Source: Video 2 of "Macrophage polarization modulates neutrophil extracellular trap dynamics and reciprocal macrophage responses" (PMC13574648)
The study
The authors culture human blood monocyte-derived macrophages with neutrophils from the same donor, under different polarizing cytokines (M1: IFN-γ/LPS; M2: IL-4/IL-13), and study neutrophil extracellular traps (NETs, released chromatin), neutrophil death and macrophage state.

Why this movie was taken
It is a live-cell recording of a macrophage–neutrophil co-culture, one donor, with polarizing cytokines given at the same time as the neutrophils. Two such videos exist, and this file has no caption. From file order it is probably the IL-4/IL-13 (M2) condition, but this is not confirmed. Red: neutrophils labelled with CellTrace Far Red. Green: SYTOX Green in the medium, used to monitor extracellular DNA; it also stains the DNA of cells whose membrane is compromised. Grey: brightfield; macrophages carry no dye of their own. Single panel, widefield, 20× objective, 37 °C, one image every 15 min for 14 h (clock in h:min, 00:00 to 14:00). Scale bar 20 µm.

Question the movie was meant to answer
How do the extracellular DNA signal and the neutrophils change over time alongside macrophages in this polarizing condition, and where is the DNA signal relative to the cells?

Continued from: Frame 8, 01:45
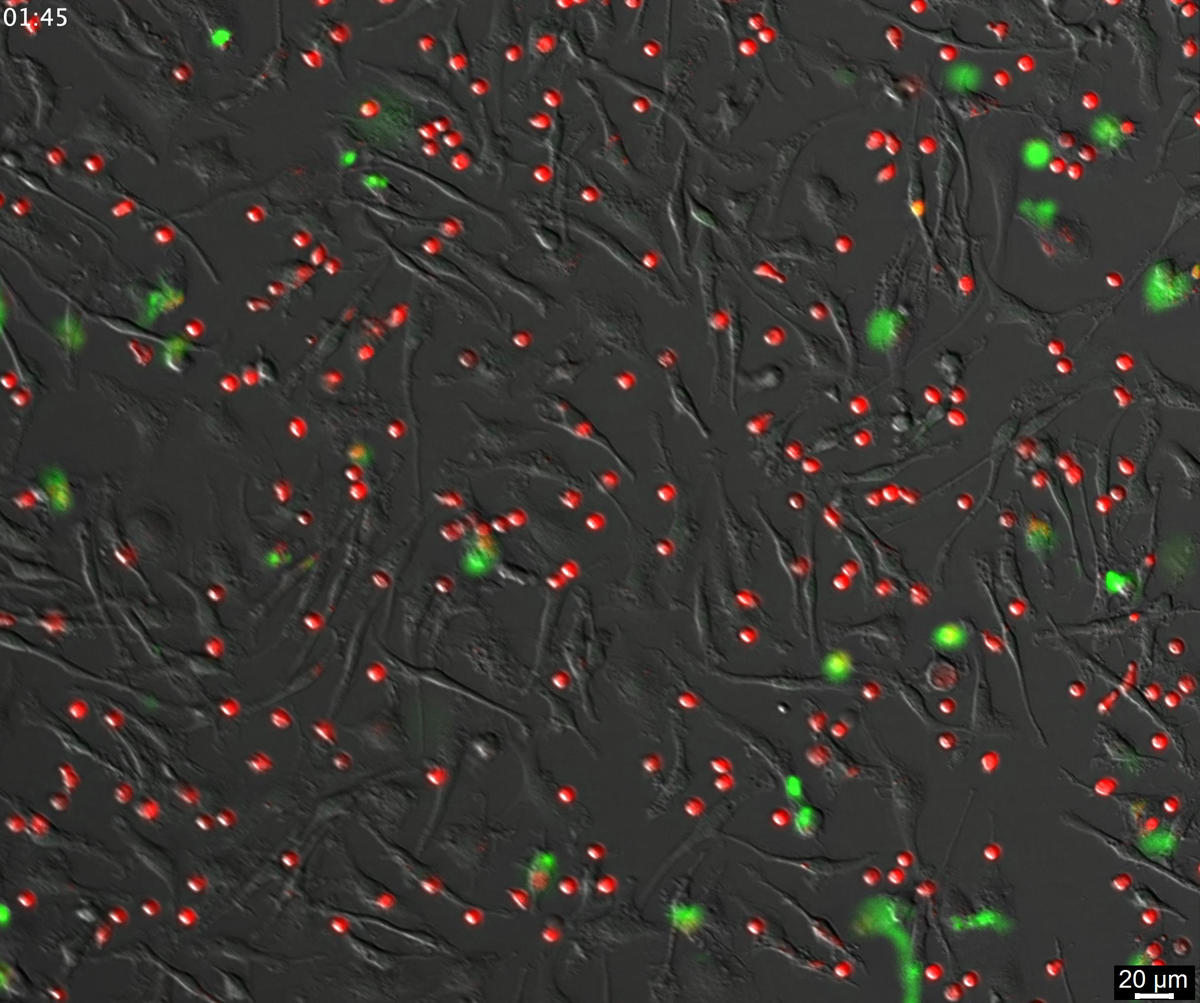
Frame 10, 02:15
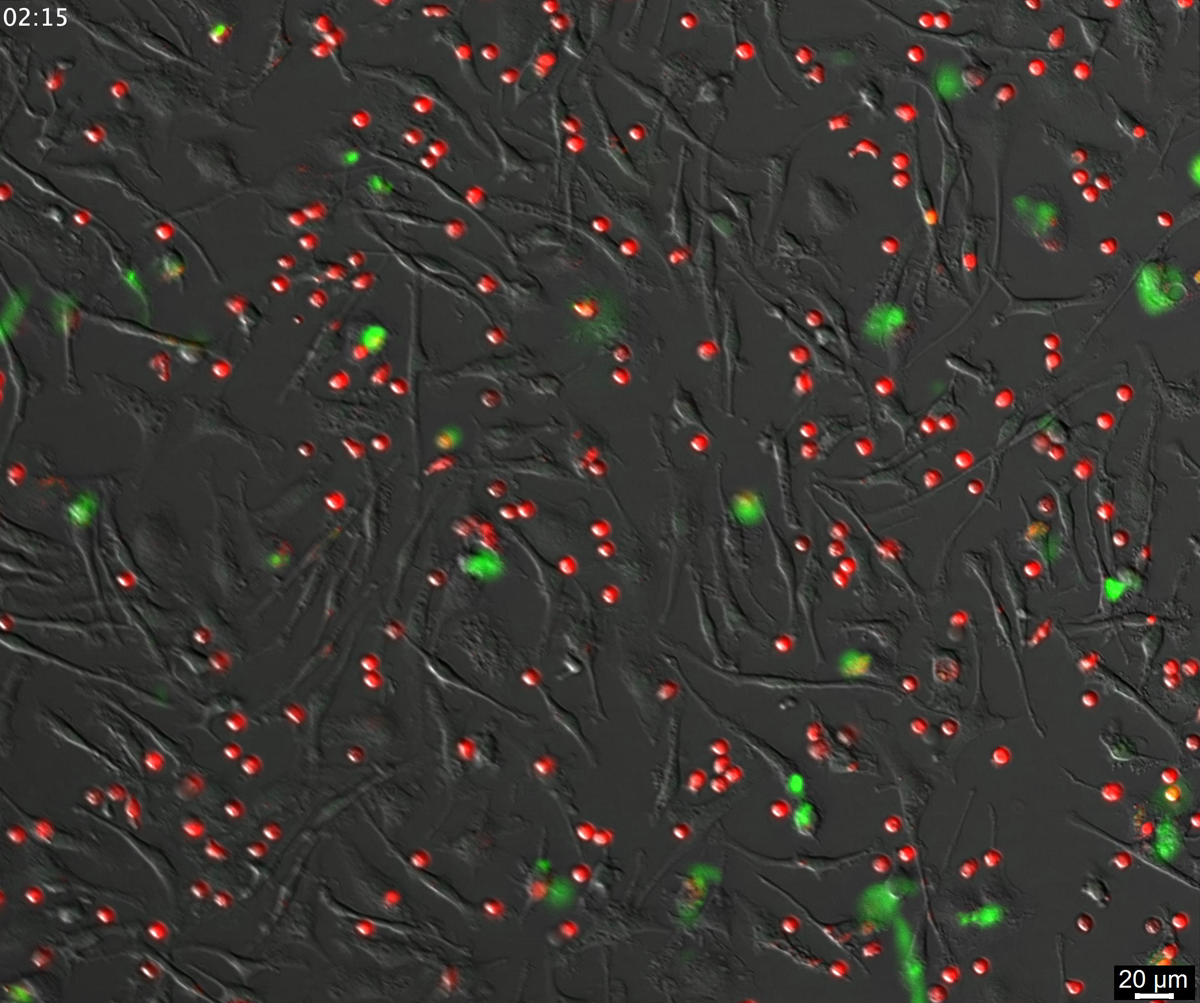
Macrophages are drawing anchored DNA into new shapes while loose corpses still circulate, and most neutrophils keep CellTrace and exclude SYTOX. The lower-edge DNA is now a band about 70 µm long, fixed at its foot beside an adherent macrophage, with another macrophage's edge lying in its raised head. Tension between moving cells would explain the stretching, though flow could help.

Exposed-DNA sites remain near 30. The doubly labelled body first seen at 01:45 stays beside its long macrophage spindle, while an older neighbour right of centre has left its place. A new body at centre has an off-centre SYTOX haze; spreading chromatin or a defocused corpse could produce it.

At left, DNA and a CellTrace-bearing remnant that overlapped at 01:45 now lie about 20 µm apart, and the DNA tapers into a short strand beside a macrophage. That suggests sticky chromatin under tension, but does not identify NETosis.

The rounded cell with faint CellTrace remains SYTOX-negative and shows internal specks and a spread base. This favours a living macrophage holding neutrophil material, although the uptake itself was not seen. The neutrophil on the upper spindle keeps under a fifth of its 00:45 SYTOX but most of its CellTrace. The large deposits have not faded like this, so removal so far concerns compact, held corpses.

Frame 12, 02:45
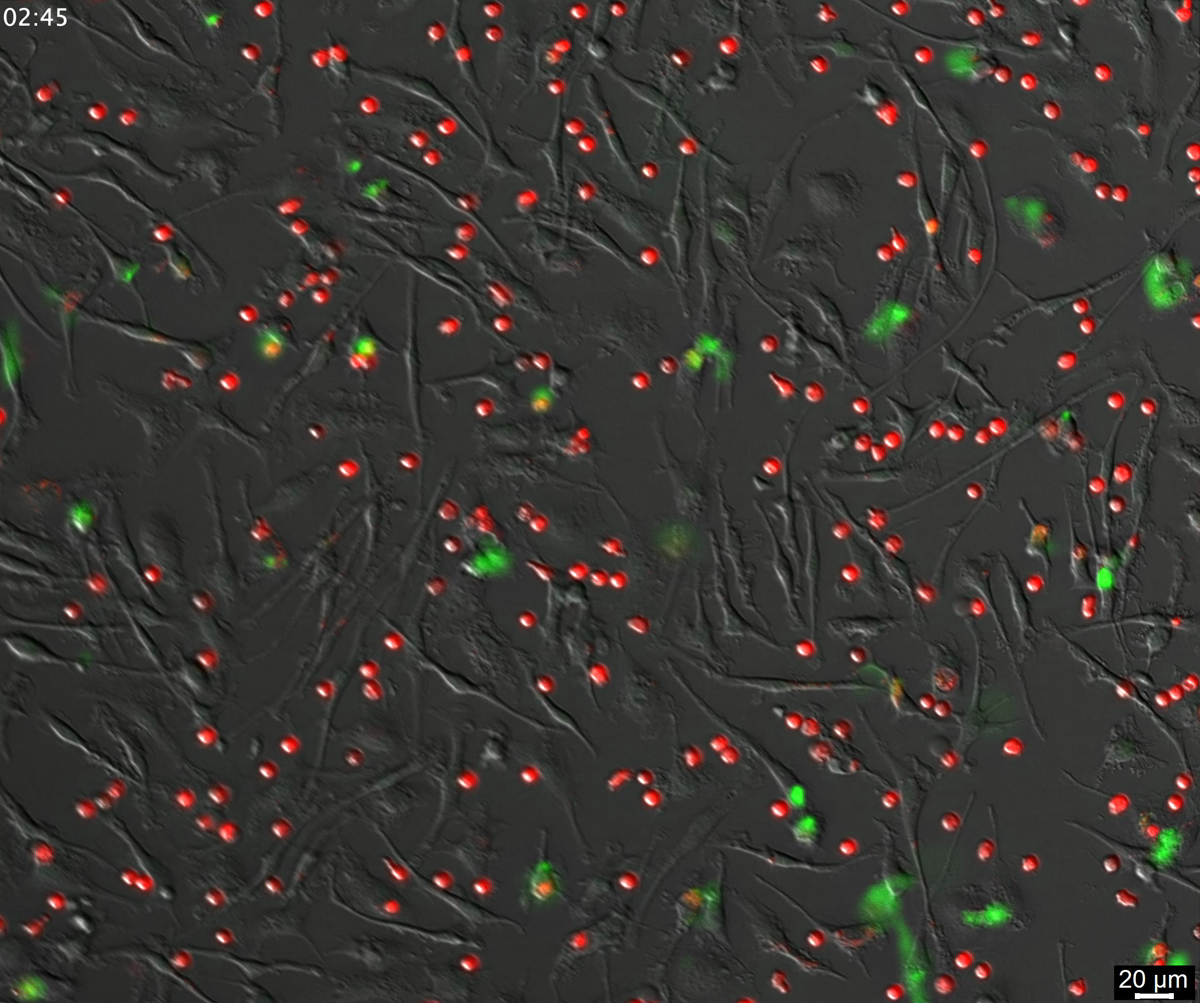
Macrophage processes appear to be catching leaky neutrophil material. Right of centre, a rounded doubly labelled body beside a long spindle becomes an arc along it by 02:30. By 02:45 a compact doubly labelled remnant remains at the spindle's end, with a thin SYTOX strand. Sticky chromatin from a ruptured neutrophil, adhering and being pulled by the macrophage or by flow, would explain this. Faint CellTrace along the spindle could be smeared or ingested protein.

Near upper centre, the hazy body from 02:15 is gone, and an arch-shaped DNA deposit about 25 µm across, present by 02:30, lies against macrophage processes. It may be the same material settling and spreading, or a new arrival. A fainter, streaky haze at lower right also resembles loose chromatin, but one frame cannot establish a NET.

Elsewhere held corpses are nearly cleared of DNA. The neutrophil on the upper spindle and the pair left of centre each retain under a fifth of their 00:45 SYTOX, yet CellTrace is still there. In two hours, then, DNA signal has gone much faster than labelled protein. Most neutrophils still exclude SYTOX and keep CellTrace. The two macrophage-tip lumps and the long lower-edge band persist.

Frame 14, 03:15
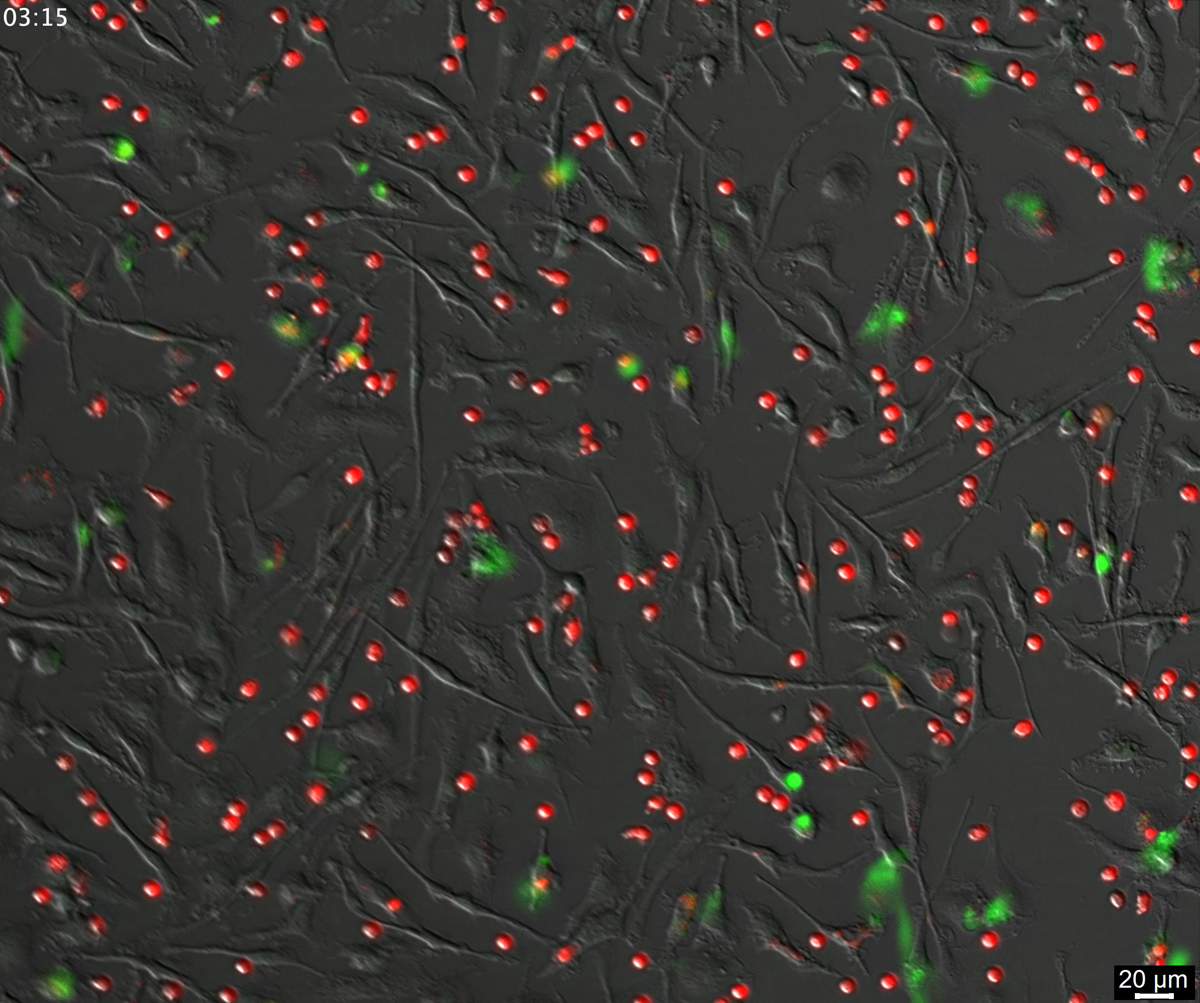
The chromatin caught on macrophage processes is being pulled apart, while most neutrophils keep CellTrace and still exclude SYTOX. The arch-shaped deposit near upper centre separates through 03:00 into a thin DNA streak aligned with a macrophage spindle and a compact body carrying both labels a short way off. Adhesive chromatin stretched by moving macrophages or flow would explain this, but two loosely touching remnants could also have parted. At the left, one DNA body dims and gives way to a small streak and a faint, separate haze; dispersal, defocus or early degradation are all possible.

A compact SYTOX body now lies on a macrophage spindle at upper left that was bare at 03:00, so this corpse was probably carried or drifted there and caught. A doubly labelled body near upper centre may be a fresh death or a drifting corpse. The streaky lower-right haze was gone by 03:00, weakening my loose-chromatin reading.

The lower-edge band is now about 85 µm long, with its head against one macrophage spindle and its foot beside another, so it looks increasingly like chromatin stretched between cells. It and the macrophage-tip lumps outlast the small held corpses. The rounded cell with CellTrace specks stays SYTOX-negative, still fitting a living macrophage.

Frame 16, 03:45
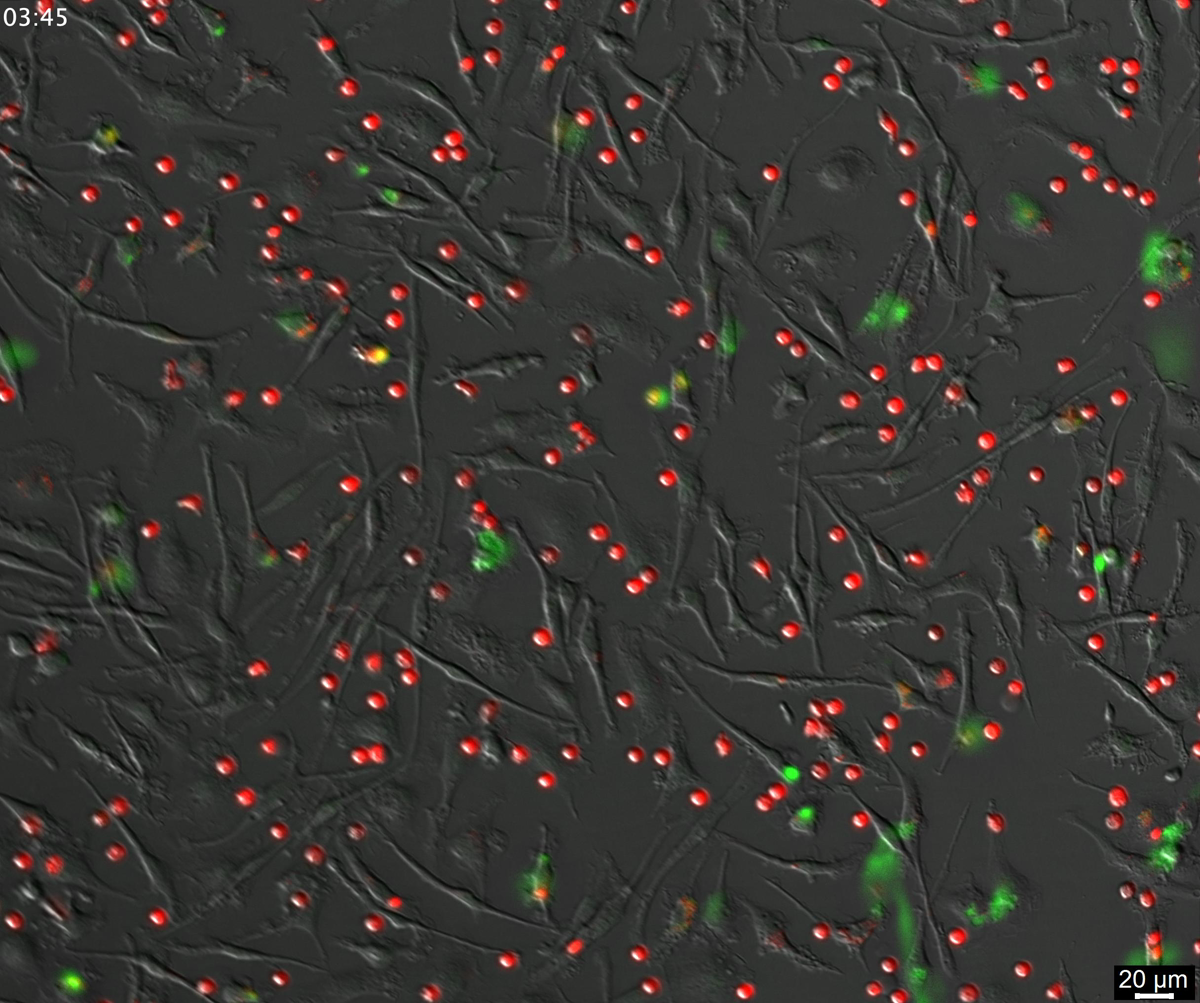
A macrophage at upper left has very probably engulfed a neutrophil corpse. The SYTOX body that lay on its spindle at 03:15 sits within the spindle's outline at 03:30, and by 03:45 the macrophage has rounded up around it. SYTOX falls to about a third in those 30 min while CellTrace is unchanged. Uptake with rapid DNA degradation fits best; a different corpse arriving is unlikely.

Neutrophils remain mobile around anchored DNA. Near the centre, a cluster of about six neutrophils beside the large DNA deposit thins to about three, while the deposit stays put, slightly dimmer than at 02:15. Contact with this chromatin is therefore not permanent trapping, and neutrophils no longer seem necessary to hold it there. The lower-edge band has reached nearly 100 µm, and a macrophage spindle now lies across its head.

Near upper centre, the doubly labelled body shifts about 20 µm and fades into a streak along macrophage processes, suggesting spreading or capture. The rounded cell with CellTrace specks becomes irregular and elongated, supporting a living macrophage carrying neutrophil material.

A bright doubly labelled body at lower right of centre is new at 03:30 but dimmer now, so local death is uncertain. Most neutrophils still exclude SYTOX.

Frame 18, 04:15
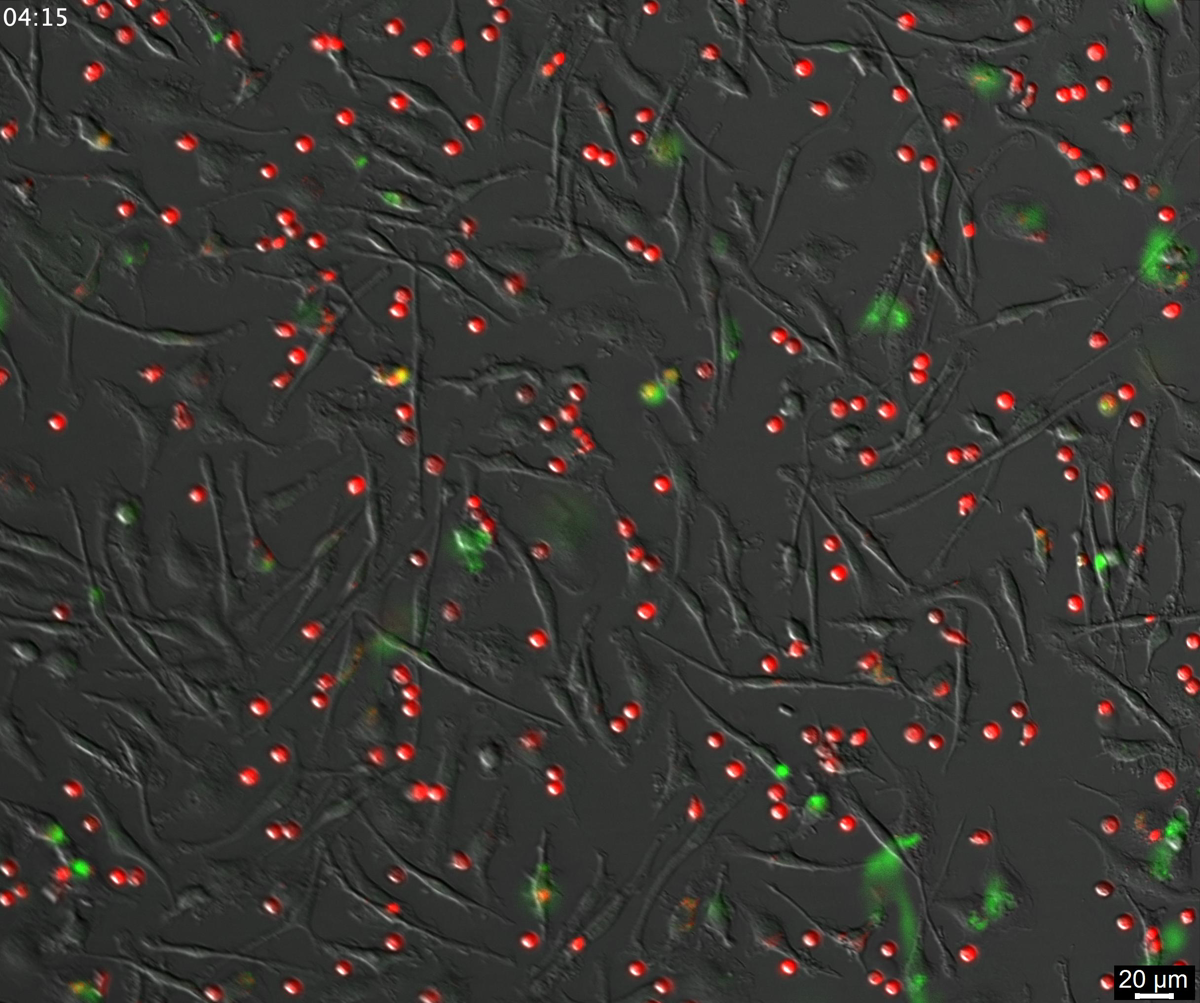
Left of centre, a neutrophil probably ruptures and its contents spread across macrophage processes. A slightly blurred, CellTrace-bearing, SYTOX-negative cell at 03:45 is followed in the same place by a larger doubly labelled body at 04:00. By 04:15 only diffuse DNA haze and streaked CellTrace debris lie along the adjacent processes. Membrane failure followed by chromatin and protein dispersal fits best, by lytic death or NET release. This is the strongest candidate yet for death in place, although a drifting corpse could have replaced the intact cell.

At upper left, the corpse inside its macrophage has about a fifth of its 03:15 SYTOX left while CellTrace persists, strengthening the case for phagosomal DNA degradation. The doubly labelled DNA at the left shrinks to a haze with CellTrace specks over a macrophage, where dispersal is as likely as clearance.

Two compact SYTOX bodies now lie at lower left. The large central deposit has lost about a third of its SYTOX since 02:15 as it is reshaped, so the big anchored masses are starting to fade too. The lower-edge band stays long, and a compact bright piece of it sits on the far side of the macrophage spindle. Most neutrophils still exclude SYTOX.

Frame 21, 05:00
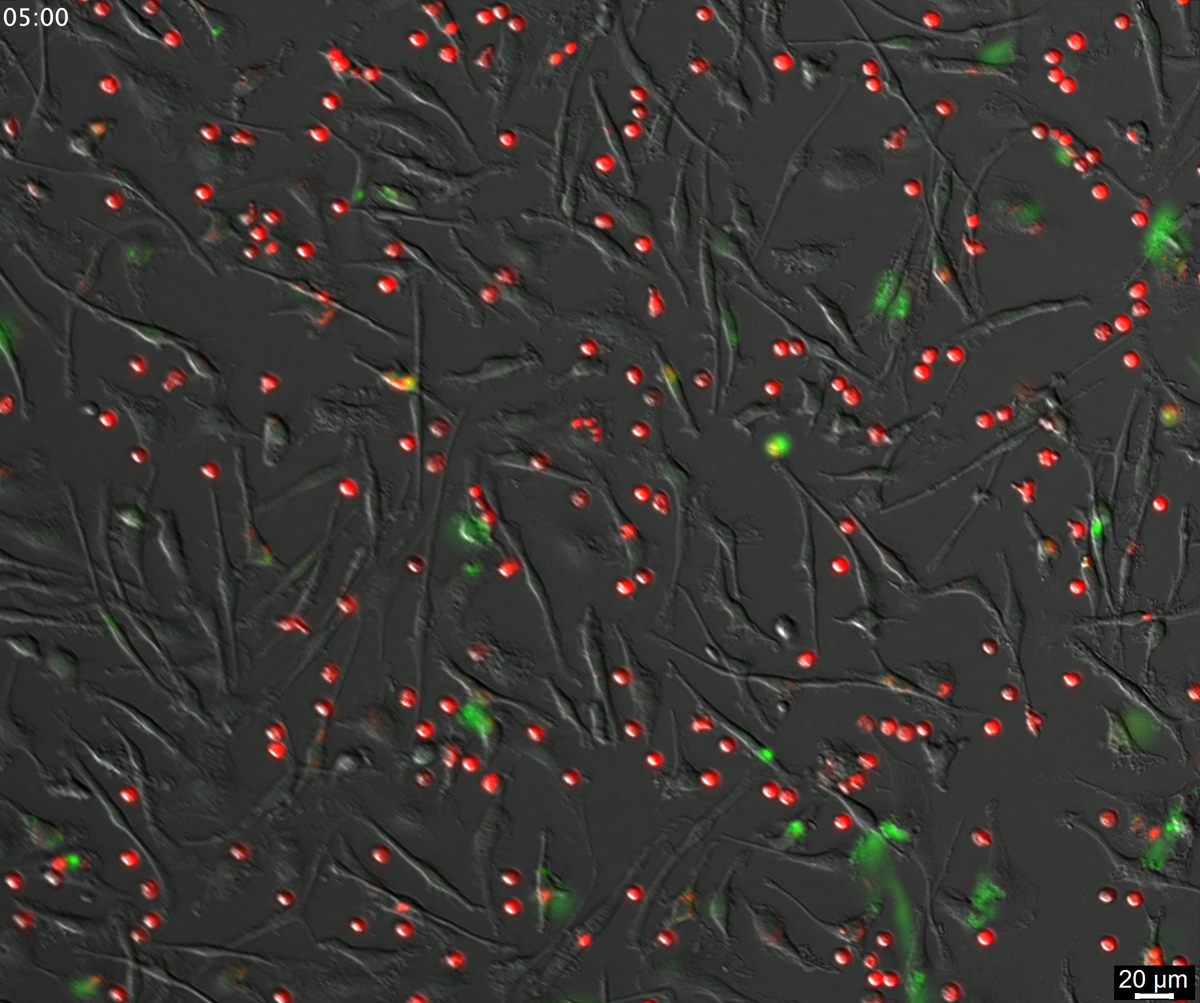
Some neutrophil material near the centre seems to be taking a quieter route out. A small cluster of CellTrace-bright, SYTOX-negative beads, in place since about 02:45, still lies on a textured, spread macrophage. Apoptotic fragmentation with sealed membranes, or pieces already engulfed, would fit; a lobed living cell is less likely after two hours. SYTOX alone would miss this fate.

Leaky remnants meanwhile divide into loose and held. Of the doubly labelled pair near the centre, the larger has gone and a similar body sits about 70 µm away, probably the same corpse adrift, while its smaller partner stays on a macrophage spindle. At lower left, one of the two SYTOX bodies dims to a diffuse remnant against a cell, so degradation or dispersal is possible.

Left of centre, a hazy DNA body about 20 µm wide appears at 04:45 and becomes an irregular patch beside neutrophils and a macrophage: settling, or release there. The 04:15 haze has mostly gone by 04:30, leaving a small doubly labelled speck in the macrophage spindle and CellTrace streaks along a neighbouring process, as expected if macrophages took up part of the debris. The large central deposit fades sharply, losing nearly half its SYTOX since 04:15. Most neutrophils exclude SYTOX.

